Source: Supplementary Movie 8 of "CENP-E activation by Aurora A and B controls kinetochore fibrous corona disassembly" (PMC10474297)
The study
The authors film dividing human U2OS cells to test how phosphorylation and motor activity of CENP-E, a kinesin that walks toward microtubule plus ends, affect the fibrous corona, the outermost layer of the kinetochore.

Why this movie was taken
To compare a mutant CENP-E with chemically inhibited normal CENP-E, with and without Spindly, an adaptor that recruits the motor dynein to kinetochores. Three rows, labelled: top, GFP-CENP-E T422A (cannot be phosphorylated by Aurora A/B at threonine 422); middle, wild-type (WT) GFP-CENP-E plus Cmpd-A, which blocks CENP-E ATPase activity; bottom, the same with Spindly depleted by siRNA (siSPDLY). Left: GFP-CENP-E alone (grey). Right: merge of GFP-CENP-E (green), DNA (H2B-RFP, shown blue) and microtubules (SiR-tubulin, red). Spinning-disk confocal, maximum projections. Clock in hour:min, 00:00 to 01:30, 46 frames (about 2 min apart). No scale bar seen in the two frames checked.

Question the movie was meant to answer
Where is CENP-E over time in each condition, and how do the chromosomes and spindle behave?

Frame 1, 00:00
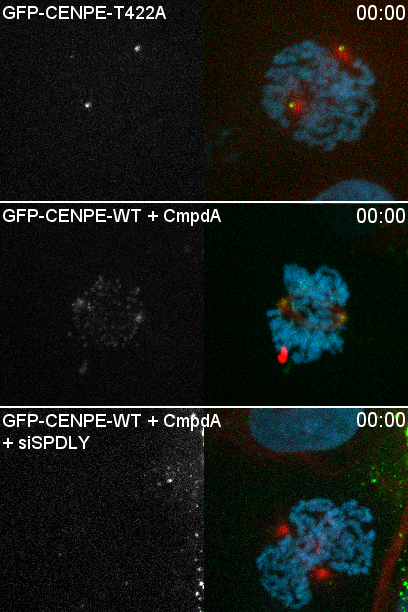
In these dividing U2OS cells, each chromosome must attach to spindle microtubules through its kinetochores. Before stable attachment, kinetochores build a fibrous corona containing CENP-E, Spindly and dynein, among others. From other work, dynein carries chromosomes toward the poles and strips corona proteins poleward, while CENP-E walks the other way, taking polar chromosomes to the equator. The experiment asks what happens when CENP-E cannot be phosphorylated at T422 or cannot use ATP, and whether Spindly-dependent dynein then decides where it goes.

All three cells are entering mitosis: their chromosomes are condensed but unaligned, and each has two separated microtubule asters. In the T422A cell, CENP-E is concentrated in one spot at each aster, so it is at or beside the centrosomes, with no clear kinetochore signal. The inhibited wild-type cell is probably just past nuclear envelope breakdown, because CENP-E already dots the chromosomes in a kinetochore-like pattern and is also enriched at both poles. In the Spindly-depleted cell, CENP-E is not detectable above background on chromosomes or asters; the bright GFP specks lie outside it, apparently in a neighbour. This cell may simply be earlier in mitosis or express less GFP, so its difference cannot yet be credited to Spindly loss.

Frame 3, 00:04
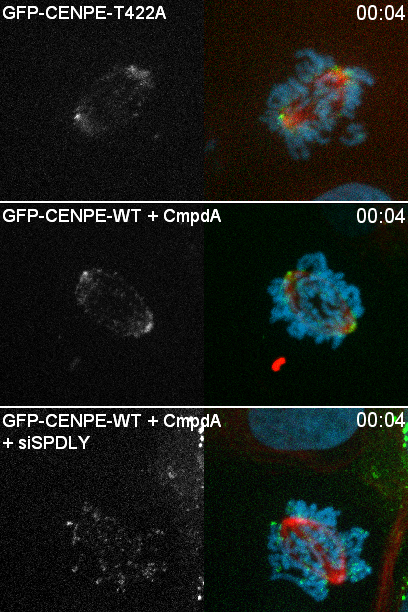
In all three cells CENP-E now has access to the kinetochores, but only the two with Spindly gather it toward the poles. The T422A and Spindly-depleted cells probably broke down their nuclear envelopes by 00:02, when CENP-E puncta first appeared on their chromosomes. The Spindly-depleted cell's earlier blankness was therefore mostly timing.

By 00:04 T422A CENP-E forms a crescent at each pole, with faint signal along the spindle. Inhibited wild-type CENP-E has likewise gone from scattered dots to an elongated outline with bright polar ends, as the chromosomes form a ring around the lengthening spindle. Without Spindly, the puncta brighten but stay scattered over the chromosomes, and the tubulin-rich poles lack them.

This fits dynein carrying CENP-E poleward when its own motility is impaired. Whether kinetochores are being drawn in or corona material is leaving them is unresolved, and each condition is one cell.

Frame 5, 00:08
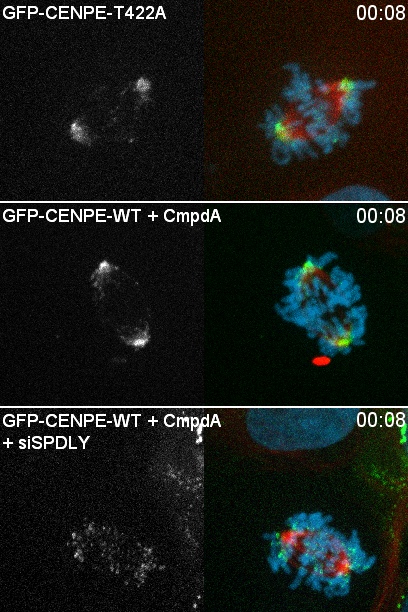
In the two cells with Spindly, CENP-E keeps gathering at the poles, while in the Spindly-depleted cell it stays on the chromosomes. The T422A crescents tighten into compact polar caps, leaving only faint puncta between them. One T422A chromosome lying apart from the spindle still carries a CENP-E dot at 00:06, then rejoins the others by 00:08, so a late-captured kinetochore keeps its corona longer.

Inhibited wild-type CENP-E loses most of its dotted outline over about 4 min, and the remaining puncta trail from the poles along the spindle flanks. Its polar signal roughly doubles from 00:04, gaining several times more than the rest of the spindle loses. Stripping of the corona already present is therefore not the whole source; more CENP-E is probably arriving from the cytoplasm, perhaps loading onto kinetochores and being carried off in turn.

Much of the DNA in both cells still lies between the poles, so CENP-E moves poleward more completely than the chromosomes. This favours dynein stripping, although some kinetochores may themselves be clustered at the poles.

Without Spindly, discrete puncta persist among the chromosomes and no polar cap forms. Its asters remain distinct, so the missing caps are not explained by missing poles. No cell has formed a metaphase plate.

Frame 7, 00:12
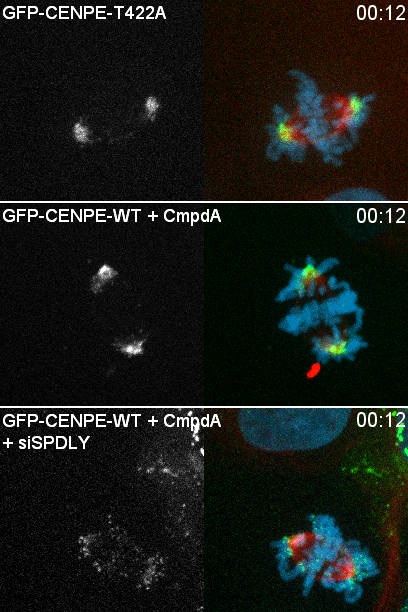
The inhibited wild-type cell is now sorting its chromosomes into two populations, which helps separate CENP-E's movement from that of the chromosomes. A rough plate emerges between the poles by 00:10 and is clearer at 00:12, while other chromosomes remain clustered around each pole. Many chromosomes can therefore congress without CENP-E's ATPase activity, probably by biorienting directly, whereas polar chromosomes usually need that motor.

CENP-E is concentrated at the poles and undetectable on the plate, so those kinetochores have probably lost most of theirs. This strengthens the case for stripping, although the caps may include CENP-E on polar kinetochores.

The T422A cell shows a similar but less distinct split, with compact CENP-E caps and only a faint trail of puncta between them.

Without Spindly, CENP-E remains in discrete puncta. More now gather around the two asters, leaving the middle sparser, but they do not merge into caps. They may be kinetochores moving with their chromosomes, so Spindly loss does not abolish all poleward bias.

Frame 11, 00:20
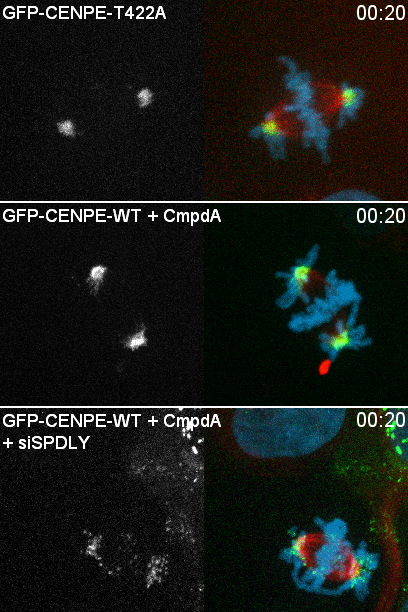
All three cells now divide their chromosomes between a central group and polar groups, and CENP-E marks the poles differently with and without Spindly. The T422A cell catches up with the inhibited wild-type cell: its chromosomes draw into a ragged plate across a clear bipolar spindle, while a few stay beside each pole. The last CENP-E puncta between its caps fade by about 00:18, consistent with aligned kinetochores having shed most of their corona.

The inhibited wild-type cell changes little. Its plate and polar chromosomes both persist, as expected if polar chromosomes cannot be carried inward without CENP-E motility.

Without Spindly, chromosomes also gather centrally, but CENP-E remains as separate puncta clustered among the polar chromosomes outside the asters, with a few weaker ones in between. From about 00:16 a small chromosome carrying a CENP-E punctum sticks out beyond one pole, so at least one kinetochore is failing to engage the spindle. The polar puncta probably mark unaligned kinetochores that retain their corona. The weaker central signal suggests that attached kinetochores can lose CENP-E without Spindly, perhaps through reduced recruitment, although puncta may also have moved poleward with their chromosomes.

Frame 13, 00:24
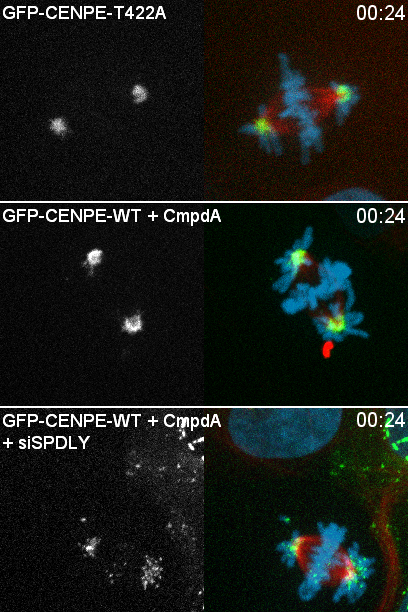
The Spindly-depleted cell now builds its own metaphase plate, which makes its failure to form CENP-E caps harder to blame on a delayed spindle. Chromosomes that looped around the spindle at 00:20 are mostly drawn into a band across its middle by 00:24, leaving a group at each pole. The plate is nearly free of CENP-E, whereas the polar groups keep separate puncta, and a few more sit to one side between them. This strengthens the idea that Spindly-independent loss accompanies attachment, while unaligned kinetochores retain their corona. The small chromosome beyond one pole separates further by 00:22, its bright CENP-E punctum travelling with its H2B. It is probably unattached or poorly attached, and its kinetochores keep their CENP-E.

In the inhibited wild-type cell, the strands trailing from the caps toward the equator shorten, as if the last CENP-E is being gathered poleward. T422A caps barely change while its plate narrows slightly. Polar chromosomes persist in all three cells, as expected without effective CENP-E transport, though 4 min is too short to show they are stuck.

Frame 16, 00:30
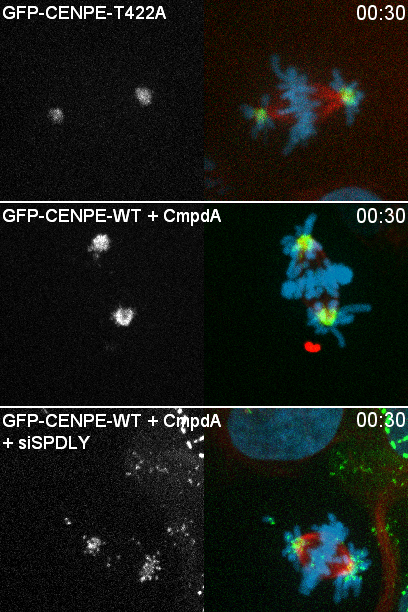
All three cells hold the same arrangement, a central plate with chromosomes stranded at both poles, and none has begun anaphase. Those polar kinetochores are probably keeping the spindle checkpoint active, though this is early for a delay to be obvious.

In the inhibited wild-type cell, DNA linking the plate to one pole along the spindle's flank is gone by 00:26, leaving a better separated plate. That chromosome may have joined the plate or the polar group. CENP-E caps stay bright, one of them cupped open toward the equator, so CENP-E is retained around the poles. In the T422A cell one cap loses nearly half its signal while the other barely changes. Gradual release at that pole is possible, but the pole moving out of focus would look the same; bleaching alone should dim both.

Without Spindly, CENP-E puncta remain separate at both poles, with a few between. The outlying punctum resolves into a pair by 00:28 and moves slightly farther from its pole. Two dots on one small chromosome are what sister kinetochores would give.

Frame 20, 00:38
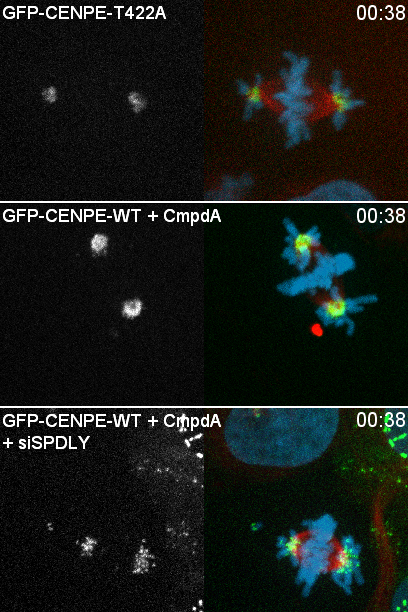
The two cells with Spindly tighten their metaphase plates without rescuing all their polar chromosomes, so biorientation proceeds while those near the poles stay stranded. In the inhibited wild-type cell, the lumpy central mass flattens into a straight band by about 00:34. The short CENP-E trail below one cap shrinks to a faint trace by 00:38, probably gathered into the pole. The other cap now looks like a ring with a dimmer centre, suggesting that CENP-E surrounds the centrosome or occupies kinetochores clustered around it.

The T422A spindle rotates, and its caps become more equal as the dim one partly recovers and the brighter one declines. The uneven dimming was therefore probably partly a focus effect, on top of a slower loss of total polar signal.

Without Spindly, the few CENP-E puncta between the poles become almost undetectable by 00:38, while the polar puncta remain separate. The outlying pair drifts farther out with its faint H2B, strengthening its identity as sister kinetochores on an unattached or poorly attached chromosome that retain CENP-E. None of the cells has entered anaphase.

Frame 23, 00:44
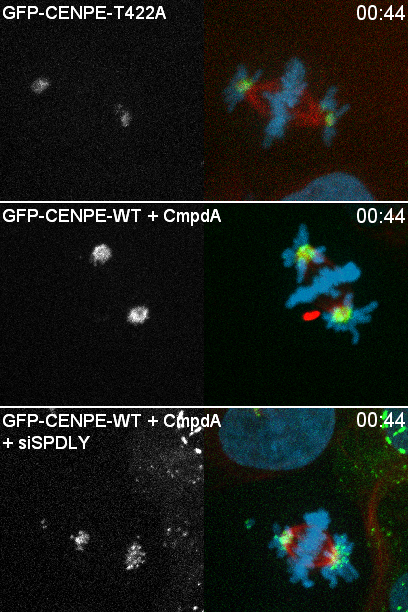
The mitotic arrangement holds in all three cells: the plates are biorienting, but their polar chromosomes are not moving inward and no sisters separate. Around each pole of the inhibited wild-type cell, chromosome arms splay outward from the CENP-E cap. Their centromeres probably face the pole while polar ejection forces push on the arms, so the caps may include polar kinetochores as well as stripped corona material. No CENP-E returns detectably to the plate.

The T422A spindle keeps rotating as a unit. One of its caps separates into two unequal patches by 00:42, still so at 00:44, so this pool is not one uniform body; it could be spreading around the pole or marking separate kinetochores, although tilt may reveal the gap.

Without Spindly, the plate tightens into a clearer band, while the polar puncta stay discrete. The outlying pair, with its H2B, drifts a little farther out by 00:42 and part of the way back by 00:44, wandering beyond its pole without sustained approach, consistent with a chromosome not effectively captured by the spindle.

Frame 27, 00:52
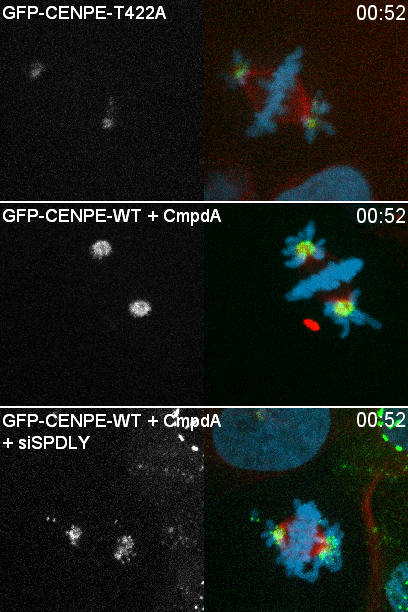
The polar chromosomes remain uncorrected roughly 50 min after nuclear envelope breakdown, long enough to suggest a checkpoint delay, since no cell has entered anaphase.

In the inhibited wild-type cell, the plate thickens briefly at 00:48-00:50, then becomes a thin, straight band, consistent with biorientation maintained without CENP-E ATPase activity. Chromosome arms still radiate from persistently bright CENP-E caps.

The T422A plate also narrows and straightens, but its caps dim. One resolves into a compact spot with faint puncta trailing over nearby polar chromosomes, so some CENP-E is probably still on their kinetochores.

Without Spindly, CENP-E stays in separate polar puncta. The outlying pair is farthest from its pole at about 00:48, then lies at half that distance by 00:52. Microtubules may have engaged this chromosome, with dynein or another minus-end-directed force pulling it. The plate looks broader at the same time, but the distance between the poles hardly changes, so tipping of the spindle's long axis is not an obvious explanation; free drift or rotation about that axis could still give one such jump.

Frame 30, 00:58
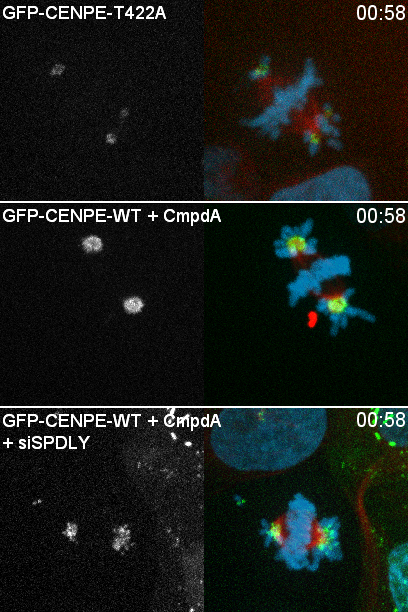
The mitotic delay continues: none of the cells has rescued its polar chromosomes or entered anaphase nearly an hour after nuclear envelope breakdown.

In the T422A cell, the faint CENP-E trail at one pole gathers by 00:56 into a second, dimmer patch, clearly separate from the compact spot at 00:58 and next to polar chromosomes. It probably marks kinetochores that retain CENP-E, although splitting or tilt of the pole could also separate the signal. The plate becomes more ragged but stays between the poles.

The inhibited wild-type plate roughens, straightens, then bends by 00:58, probably through chromosome oscillations or spindle tilt. Its CENP-E caps remain bright and the plate stays devoid of CENP-E.

Without Spindly, the outlying pair moves away from its pole again as the plate narrows into a clear band. The approach at 00:52 was therefore transient, which weakens dynein-driven capture as its cause. The poles stay about as far apart throughout, so drift of a free chromosome, or rotation about the spindle axis, fits better than tilting of the whole spindle.

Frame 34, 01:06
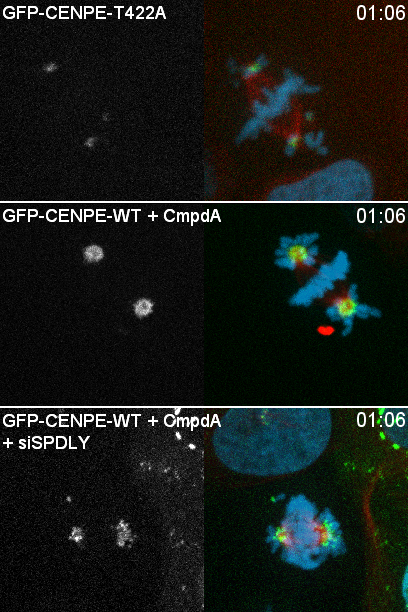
The mitotic delay now exceeds an hour after nuclear envelope breakdown, with polar chromosomes still uncorrected in all three cells and no sister separation.

The inhibited wild-type cell regains a straight, narrower plate by 01:06, so its earlier bend was temporary and its bioriented chromosomes remain under balanced spindle forces. Both CENP-E caps look like rings with dimmer centres, surrounded by radiating chromosomes. CENP-E probably encircles each centrosome, on clustered kinetochores, retained corona material or both. Both caps lose nearly half their signal at 01:02 and recover by 01:04, while tubulin holds and H2B dips only slightly, so this is most likely a momentary GFP imaging dip rather than CENP-E release.

In the T422A cell, chromosomes beside one pole spread apart, while the dimmer CENP-E patch stays next to a small piece of DNA separate from the main polar spot. This strengthens its identity as a kinetochore retaining CENP-E.

Without Spindly, the outlying CENP-E and its H2B swing from beyond the pole to the edge of the chromosome mass by 01:06, modestly closer to the pole, as the plate broadens. An earlier approach reversed, so this alone does not show capture. Polar CENP-E remains granular.

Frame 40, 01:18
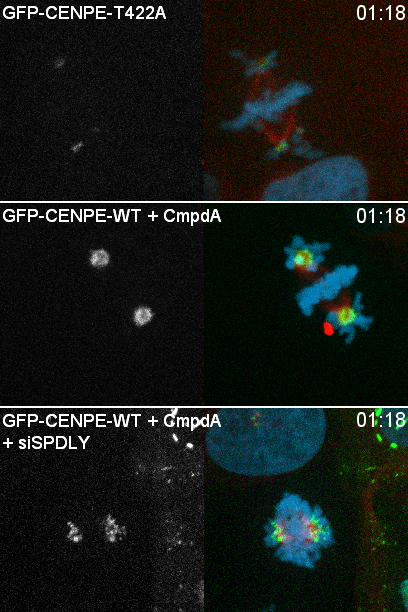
The Spindly-depleted cell brings its outlying chromosome in to the spindle pole. The CENP-E pair approaches over about 8 min, lies just outside the polar cluster at 01:12, and is no longer separate from 01:14 to 01:18. Unlike its earlier transient approaches, this one lasts. Microtubules may have engaged its kinetochores, with dynein recruited without Spindly, residual Spindly or another minus-end-directed force pulling it poleward. The two poles also draw closer by about a fifth, so the spindle is tilting or shortening and could hide a small separation. CENP-E stays granular after arrival, so chromosome movement does not require visible stripping into a cap.

In the T422A cell, the separate CENP-E patch fades beside its chromosome as both polar signals dim. Local corona loss is possible, but the shared decline also fits bleaching or focus. The plate straightens while polar chromosomes remain.

The inhibited wild-type cell keeps its CENP-E caps, CENP-E-free plate and stranded chromosomes. No cell has entered anaphase.

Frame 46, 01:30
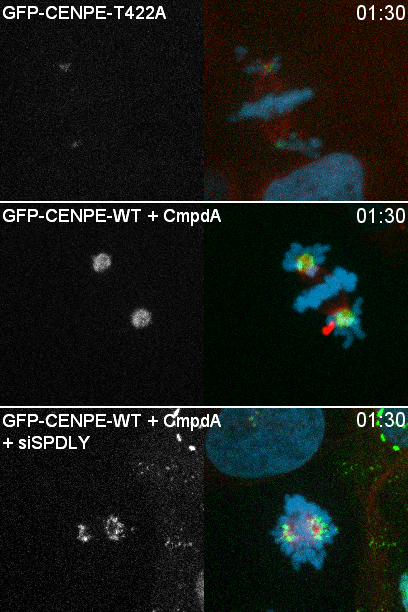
The three cells end the movie still held in mitosis, with no sister separation roughly 90 min after nuclear envelope breakdown. Their persistent polar chromosomes probably keep the checkpoint active.

The inhibited wild-type cell keeps CENP-E in rounded caps amid radiating polar chromosomes, with none detectable on its plate. The caps are about a quarter to a third below their brightest, so most of the poleward pool persists even though CENP-E cannot use ATP. The T422A plate straightens, but a small chromosome at one pole separates outward from 01:24 and CENP-E fades further at both poles. Loss from the corona remains possible, though its spindle tubulin has faded too, so bleaching or focus cannot be excluded.

Without Spindly, CENP-E puncta now partly ring one aster, consistent with kinetochores clustered around the pole and retaining their corona. The poles appear closer, probably from spindle tilt or shortening. A punctum lies just outside the ringed cluster, but this is the pole opposite to where the outlying chromosome arrived, so it does not argue against that capture; no outlier reappears at its own pole.

Overall, the comparison supports Spindly-dependent, probably dynein-driven, stripping of CENP-E, although each condition shows only one cell.

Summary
Unattached kinetochores build a corona that recruits CENP-E and, through Spindly, dynein. From other work, dynein strips corona proteins to the poles once microtubules attach (PMC10711656), while CENP-E brings polar chromosomes to the equator, perhaps mainly by starting end-on attachment (PMC12540835). At 00:00 all three cells were entering mitosis, and T422A CENP-E already sat beside the centrosomes. By 00:04 it formed polar crescents, and inhibited wild-type CENP-E had shifted from kinetochore-like dots toward the poles. By 00:12 both cells had polar caps with little signal between. In the Spindly-depleted cell, CENP-E stayed as discrete puncta, increasingly clustered around the poles.

Metaphase plates formed between about 00:10 and 00:24, so many chromosomes aligned despite impaired CENP-E. Others stayed near bipolar spindle poles until 01:30, and no cell entered anaphase, probably because the checkpoint stayed active; an untreated wild-type cell in the paper's Movie 9 separates its sisters by about 00:32. Inhibited wild-type caps remained bright and T422A signal faded. In the Spindly-depleted cell one small chromosome, carrying a CENP-E pair, left a pole from about 00:16 and returned by 01:14, and puncta came to ring the other aster. I read the puncta as kinetochores retaining their corona, but no kinetochore marker confirms it.

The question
The movie answers partly. T422A and inhibited wild-type CENP-E both accumulate at the poles and leave the chromosomes between them (00:04 to 00:12); their later plates lack detectable CENP-E (00:38, 00:58, 01:30), whereas the untreated Movie 9 cell still shows some on its metaphase plate. With Spindly depleted, inhibited CENP-E remains punctate among polar chromosomes. All three spindles are bipolar, with a plate and persistent polar chromosomes. This supports Spindly-dependent, probably dynein-driven, stripping when CENP-E cannot work normally, and suggests that T422A resembles motor inhibition. It does not show dynein directly or separate stripping fully from kinetochore clustering, and each condition is one cell. The paper's other movies fill gaps: Movie 5 shows T422A puncta also staying on chromosomes without Spindly. They also set a limit: with a different inhibitor, GSK923295, wild-type CENP-E gathers brightly at the poles even without Spindly (Movie 9), so the dependence may vary with how the motor is blocked.

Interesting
First, T422A CENP-E marks the centrosomes at 00:00, before kinetochore puncta appear, whereas the similarly early Spindly-depleted cell shows none. Some polar CENP-E may therefore never come from kinetochores. T422A cells in Movies 1 and 5 show the same early spots, including one depleted of Spindly, so the spots are robust, but their cause is uncertain. Expression-matched prophase cells, with and without dynein inhibition, would test this.

Second, inhibited wild-type caps persist while T422A caps lose most of their signal. Inhibited motors may be held on polar microtubules or kinetochores, while T422A exchanges or loses its supply. Confidence is low: tubulin also fades in the T422A cell, so bleaching or focus contributes. Photobleaching recovery and photoactivation, with matched illumination, would measure turnover.

Third, the Spindly-depleted plate is nearly free of CENP-E by 00:24, while polar puncta persist. Attachment may reduce CENP-E recruitment without Spindly-dependent stripping. Confidence is moderate to low: the signal is weak, Spindly may remain, and Spindly-depleted T422A cells in Movies 5 and 9 still show plate puncta at 00:38. A kinetochore marker plus Mad1, in Spindly-knockout cells with microtubules added back after nocodazole washout, would test whether loss follows attachment.

